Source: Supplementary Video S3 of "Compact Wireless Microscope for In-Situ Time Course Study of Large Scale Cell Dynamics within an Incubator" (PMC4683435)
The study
The authors build a palm-sized wireless microscope that works inside a CO2 incubator, and use it to image cultured human cells for 12 h with or without the anticancer drug paclitaxel, counting viable cells over time. Their counting treats attached cells and cells floating in the medium separately.

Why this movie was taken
The main text does not discuss it; an on-screen title says it shows time-lapse movies of cell division. It probably supports the handling of attached and floating cells in the counts. The view is a close-up, greyscale with green overlaid. The green is probably a cell label: the paper uses EGFP in MCF-7 and HEK293T cells and CFDA SE dye in IMR-90 fibroblasts and MCF-7. Which cell line, treatment and microscope were used here is not stated. There is one image panel with text above and below; the first and last views differ, so there may be more than one clip. No clock or scale bar is visible in the frames seen.

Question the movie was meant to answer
What happens to the shape of cells, and to their attachment to the dish, around division?

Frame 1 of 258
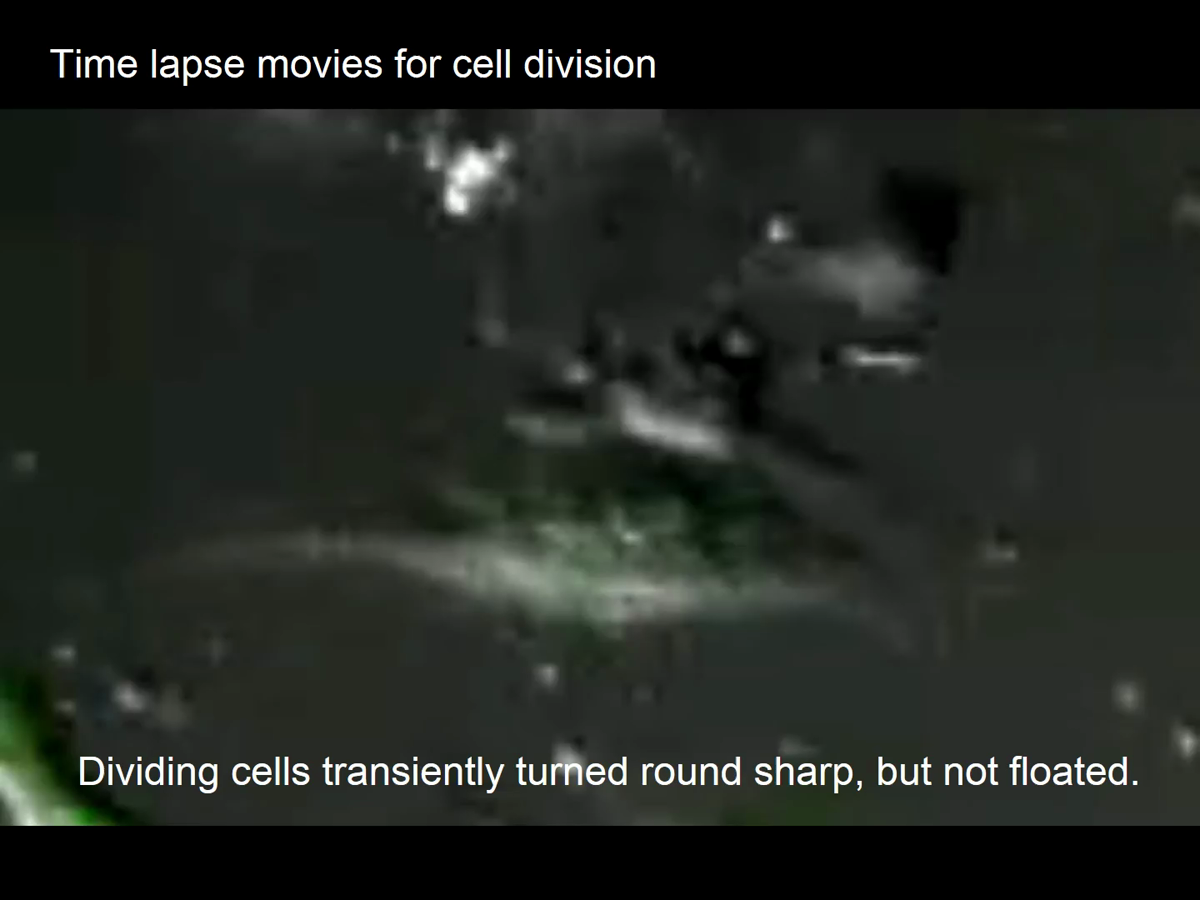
The cell at the centre is attached and spread on the dish, most likely in interphase. Its body is long and flat and tapers into thin extensions at both ends, a shape that an adherent cell can hold only while it grips the surface and pulls against it. The fluorescent label, probably cytoplasmic EGFP or CFDA SE, is strongest over the middle, where the cell is presumably thickest around the nucleus, and fades along the thin ends. The long shape would suit a fibroblast such as IMR-90, but the line is not stated. Part of a second, brighter labelled cell lies nearby.

In adherent cells generally, integrins in focal adhesions tie actin stress fibres to the matrix and keep the cell flat. In HeLa cells adhesions begin to shrink in G2, when CDK1 is held inactive [PMC6122981]; active CDK1–cyclin B1 then drives the remaining focal adhesions apart at mitotic entry [PMC9106588]. RhoA-driven actomyosin stiffens the cortex and osmotic pressure swells the cell into a ball, giving the spindle room. Retraction fibres and residual integrin contacts usually hold it in place and guide respreading of the daughters.

The movie asks whether a rounded, dividing cell stays anchored or floats off, which matters when floating cells are counted separately. The caption says it stays; this frame shows no rounding or division yet, only the spread starting state.

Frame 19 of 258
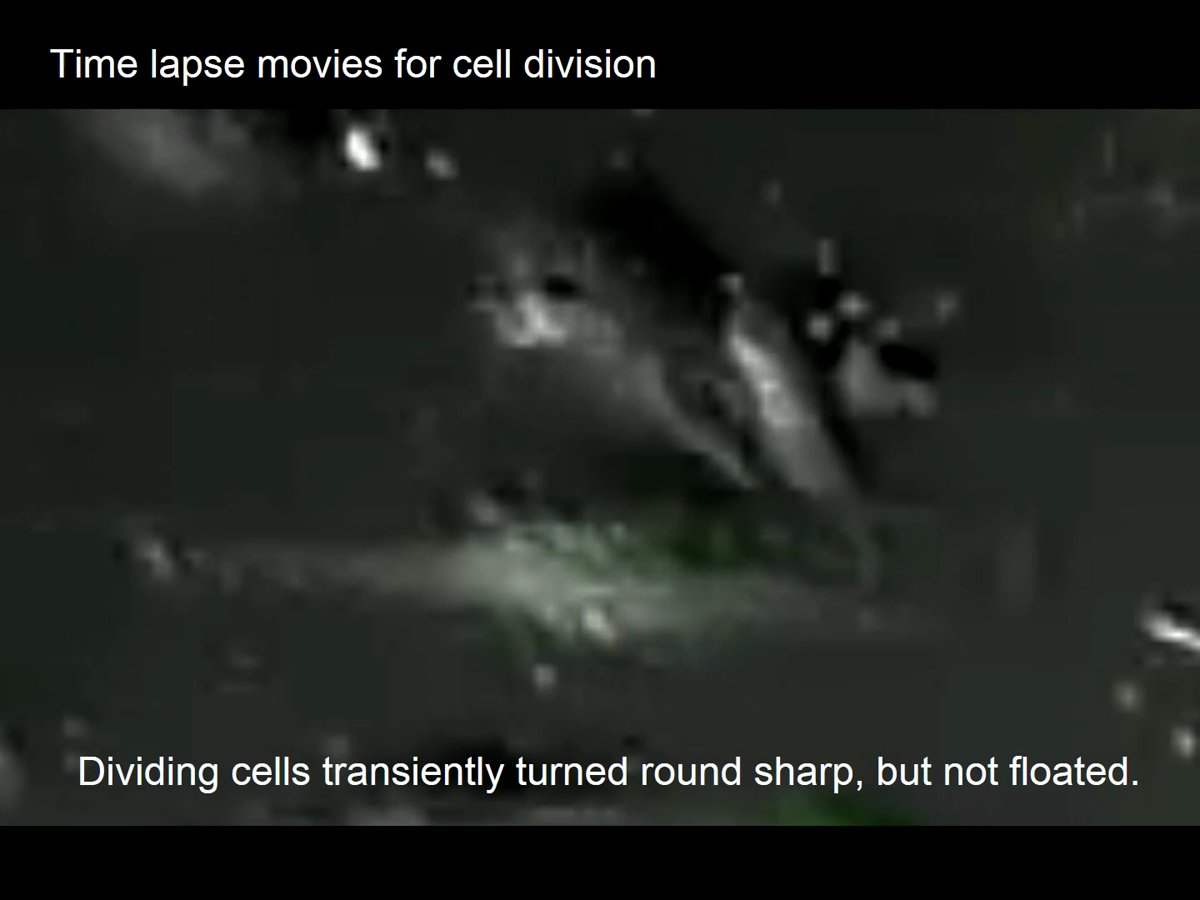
The central cell is still interphase-like and gripping the dish. Its middle has become somewhat broader and shorter, but both ends still taper and its position barely changes, so its adhesions are holding. This could be ordinary contractile remodelling or an early retraction before mitosis; without rounding, the frames cannot say which.

The neighbours are more active. The weakly labelled or unlabelled cell beside it swings from lying nearly alongside to a steep angle, first bunching up and then lengthening again, while another elongated cell advances to lie next to it. This is probably crawling: actin-driven protrusion at the front, new integrin adhesions, and myosin II pulling the rear in. The bunching is therefore better read as migration than mitotic rounding, since no sphere or daughter pair appears. The bright labelled neighbour has largely left the view, probably by migrating.

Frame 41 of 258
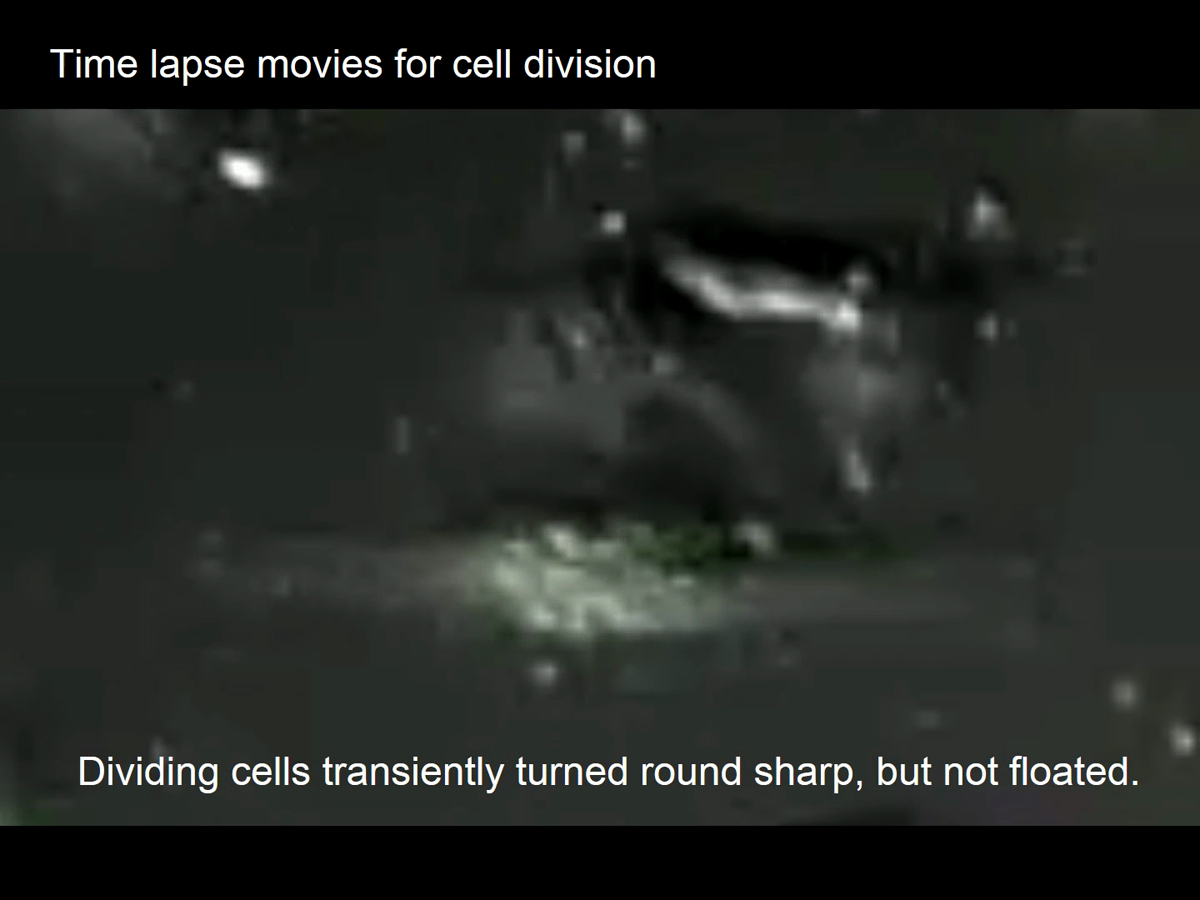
The central cell is still anchored, but its contents are gathering toward the middle. Its body is now more compact and sharply set off from two faint, thin arms, where earlier it tapered smoothly into them. The change builds mainly in the second half of the interval. Cytoplasm has probably drawn back around the nucleus, leaving thinned extensions still held to the dish. That modestly favours early retraction over ordinary remodelling, but the cell is not yet round, so mitotic entry is unproven.

The neighbours remain migratory. One stretches a narrow tip down to the central cell's end, then pulls it back quickly and shortens, while the cells beside it separate. By the end, a thin, bright cell or cell edge lies almost parallel to the central cell; I cannot tell which neighbour it belongs to. Extension followed by fast withdrawal suits adhesion release and myosin II contraction, perhaps triggered by contact. The central cell keeps its place through this, so its adhesions do not depend on these neighbours.

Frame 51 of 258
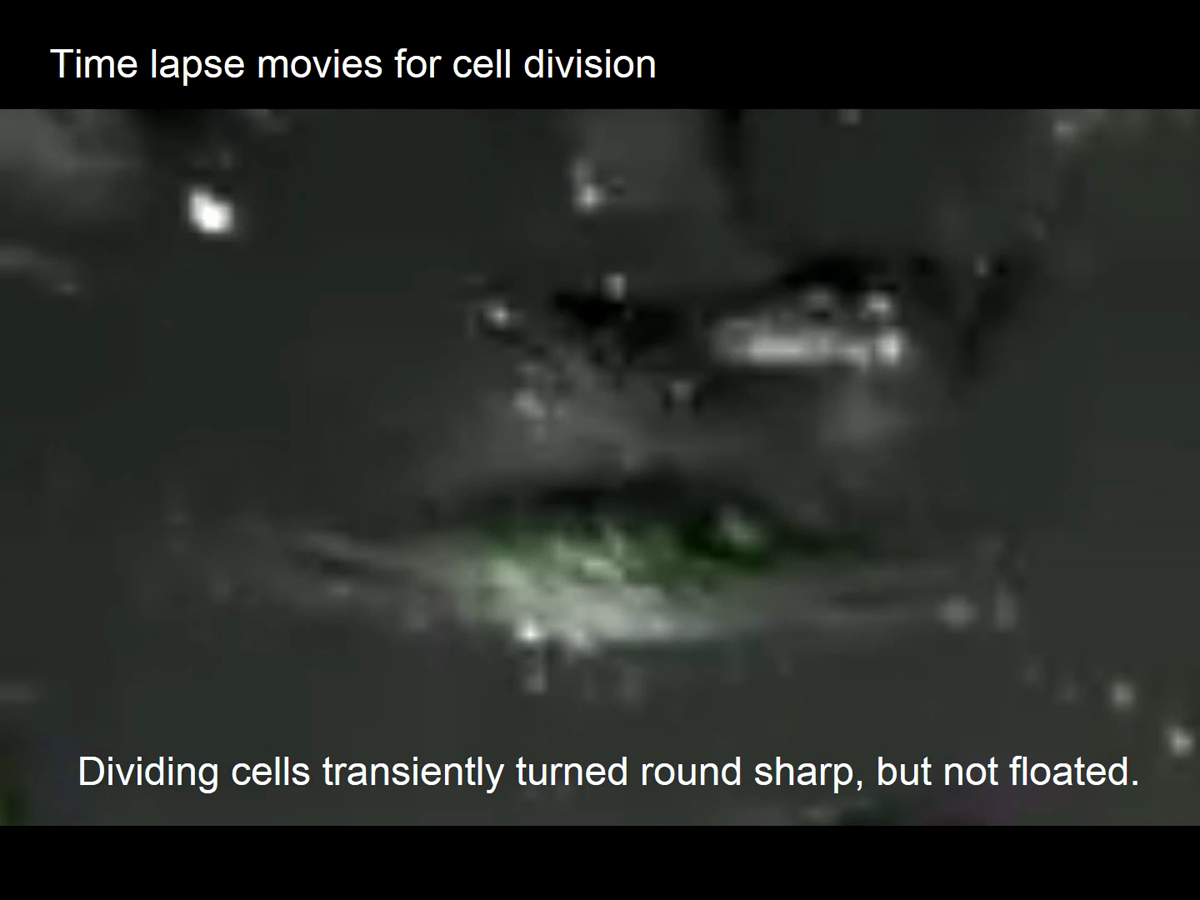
The central cell is probably still drawing cytoplasm out of its ends and growing thicker in the middle, while remaining tethered to the dish. Each arm, a faint single band before, resolves into two or more fine strands from about midway through the interval. This is what a thinning extension leaves when its membrane recedes between persisting adhesions, and it resembles early retraction fibres. The body becomes a smoother lens with one lit and one dark side, which suggests added height if the lighting is oblique. It has not shortened further, however, and its join with the arms is less abrupt than before, so mitotic rounding remains unproven; a contractile interphase cell could look similar.

The bright neighbour is still crawling. Its end stretches into a thin tail, which then vanishes quickly as the cell shortens, consistent with rear adhesions letting go under myosin II tension. The central cell does not shift with it, so its own anchorage holds.

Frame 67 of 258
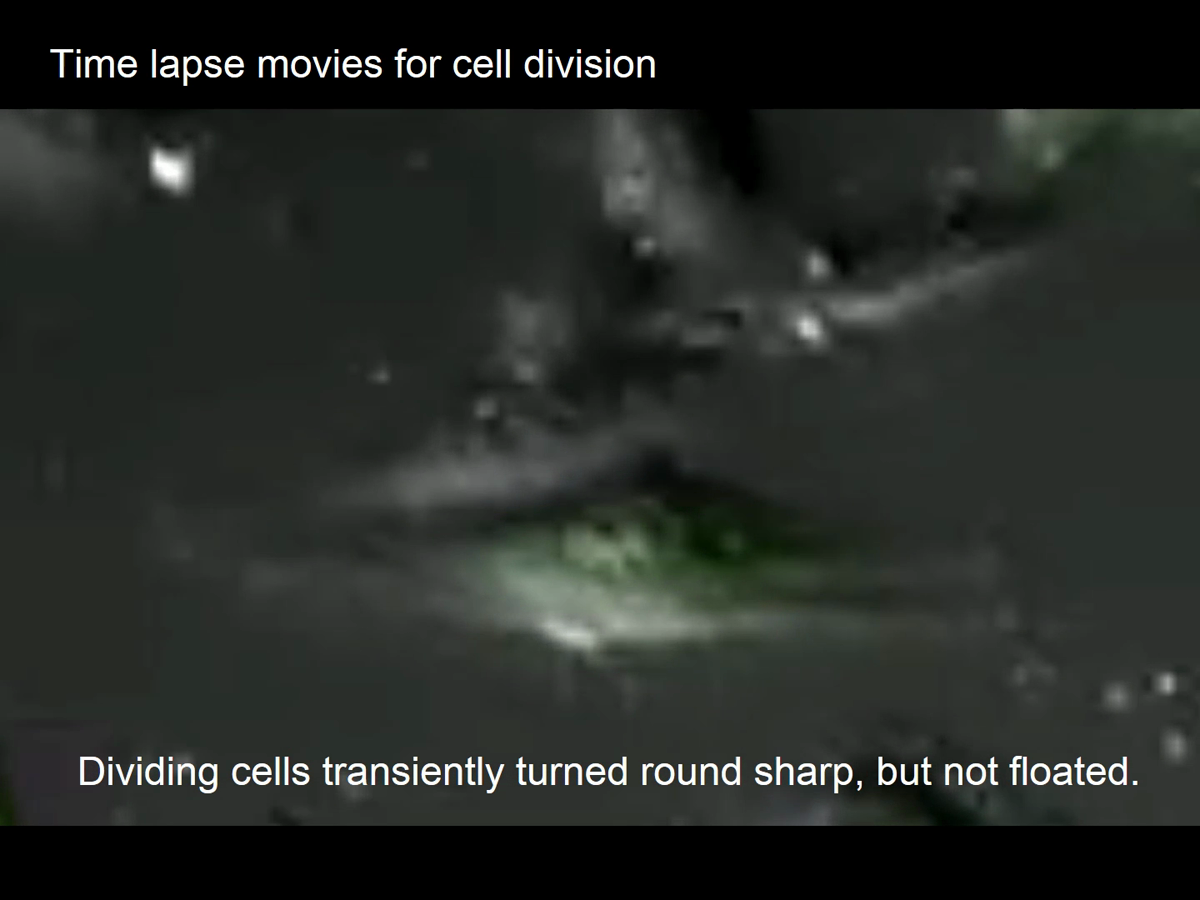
The central cell is still tethered and compacting only slowly, so it has not committed visibly to mitotic rounding. Its body shortens a little and becomes more peaked, while the paired strands at both ends fade until they are barely resolved. They may be thinning further as cytoplasm drains out, or simply slipping below the contrast limit. A mitotic cell would be expected to round up into a ball; this one keeps its pointed ends and its place, so a contractile interphase cell remains possible.

The neighbours rearrange more. The grey cell alongside withdraws the end beneath the bright neighbour and gathers into a tapered band along the central cell's flank, probably by crawling with rear release. Meanwhile the bright cell body dims and breaks up, and in the second half a thin process lengthens away from it, toward a labelled cell coming into view. This looks like flattening and protrusion, or two overlapping cells parting; I cannot trace the boundaries well enough to decide. Neither shows a rounded stage, so division is not supported.

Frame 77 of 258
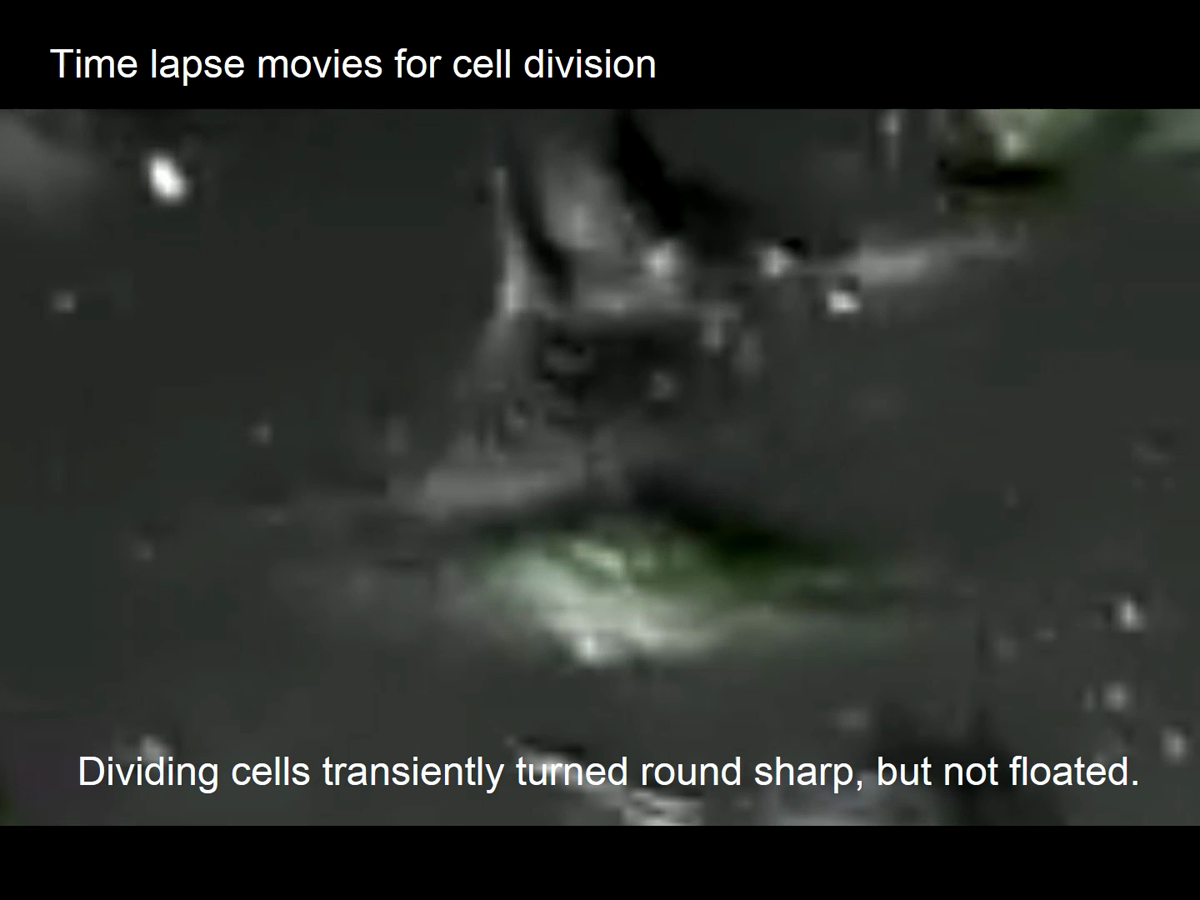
The central cell keeps its grip and its length while its arms continue to waste away, so this interval supports retraction at the margins, though not yet mitotic rounding. Its arms are shorter and fainter, most clearly on the side away from the grey neighbour, but neither the lit body nor its label becomes measurably shorter. The body instead looks brighter and fuller, as if a little thicker, although some of the fullness at its lower edge is a small bright particle lying against it. Cortical actomyosin is probably draining the thin ends while remaining adhesions hold the cell in place. It still has pointed ends rather than the round outline expected in metaphase, so a contractile interphase cell remains possible.

The grey neighbour reorganises faster. It pulls in the far tip of the band along the central cell's flank, while a sharp upright edge appears abruptly about midway and then lengthens, with a dark gap opening between it and the adjacent cell. This fits a crawling cell shifting its tension from one adhesion site to another, with the two cells parting, although their borders remain uncertain. The thin process toward the labelled cell brightens, then fades, with no lasting advance. No neighbour rounds or divides.

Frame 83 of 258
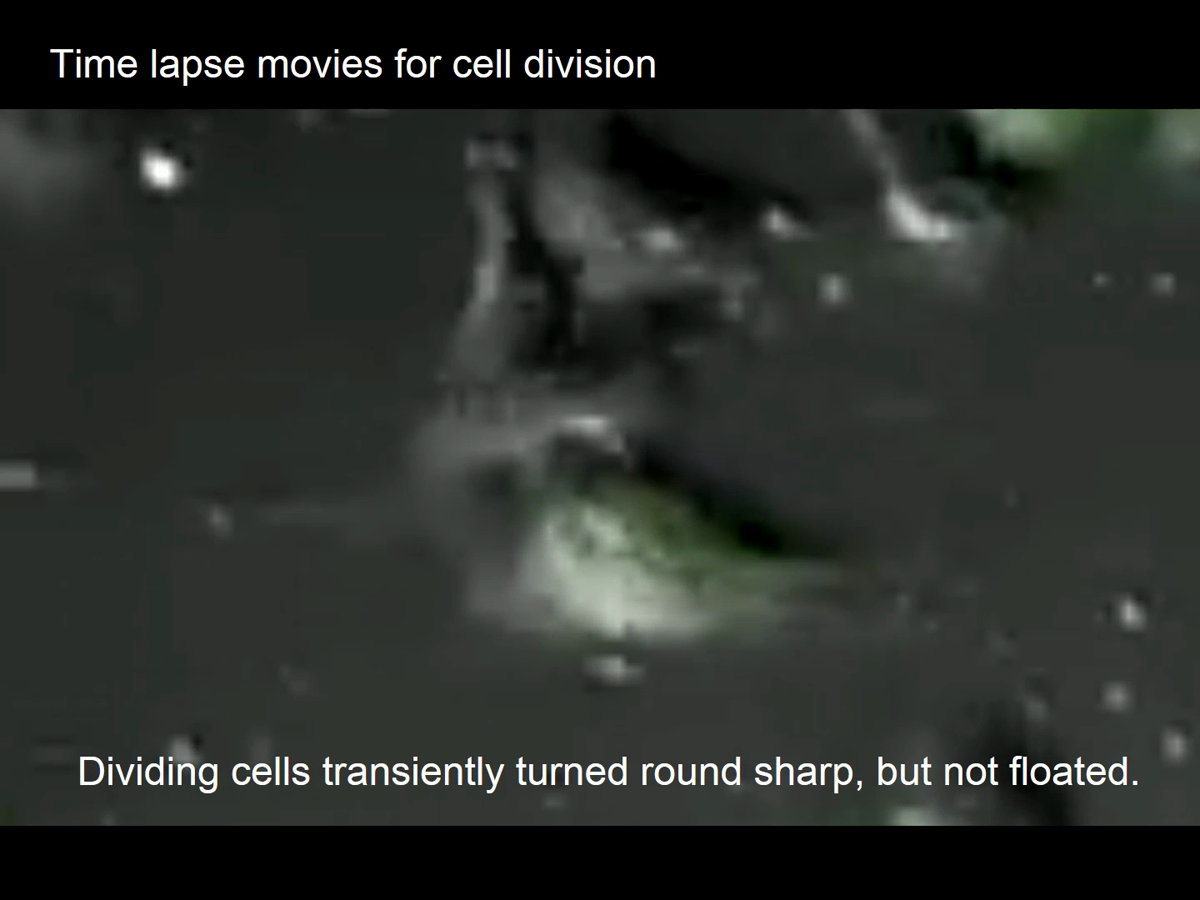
The central cell has abruptly drawn most of its tapered end beside the grey neighbour into the body, the strongest sign so far that it is rounding up. Its outline hardly changes for most of the interval. Then, in the last step, that end becomes a blunt, steep face and the labelled span shortens by about a quarter, while the opposite end still tapers to a point. Such a one-sided jump suggests adhesions failing together under actomyosin tension. The steeper face and deeper shadow fit a taller cell. The cell stays on the dish, so remaining contacts hold, and a faint haze beyond the blunt end may be thin margin that is still attached. Mitotic entry is now more likely, but releasing a trailing end to migrate would look similar; rounding of the other end would favour mitosis.

A grey margin now curves round the blunt end, either residual membrane left on the dish or the neighbour's edge filling the vacated space. A fine straight line with a bead at its far end runs outward beyond it, perhaps a retraction fibre of this cell or of the neighbour. The small particle at the lower edge now lies clear of the cell.

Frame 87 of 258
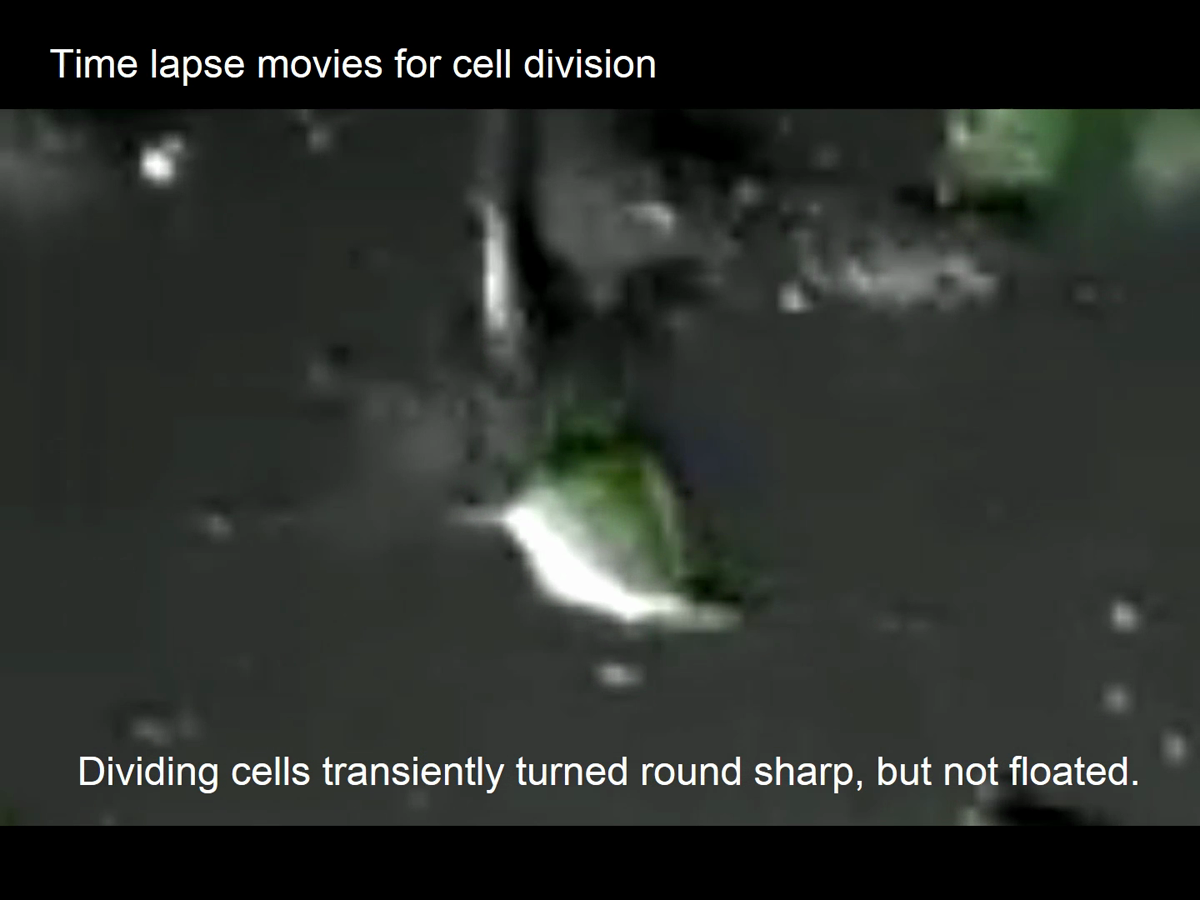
The central cell is now rounding up quickly, and mitotic entry has become the best reading. The end that still tapered at frame 83 pulls in over both steps, leaving only a short foot, so both ends have shortened and a one-sided release to migrate is less likely. The shortened body also tilts, its long axis turning roughly 40 degrees from the line of the spread cell, as if the two ends are now held unevenly. One flank becomes intensely bright while the opposite one steepens, as expected if cytoplasm is piling up into a taller body under oblique light, which also exaggerates the tilt. This burst suggests most adhesions have gone while RhoA-driven cortical tension and osmotic swelling, known from other mitotic cells, probably lift the body. Fine points remain at both ends, including the end beside the grey neighbour, so some tethers still hold. No spindle, chromosomes or furrow is visible, so division is unproven.

The grey margin there thins and breaks up, and the neighbouring process toward the labelled cell gives way to a granular patch, perhaps ruffling or retracted membrane.

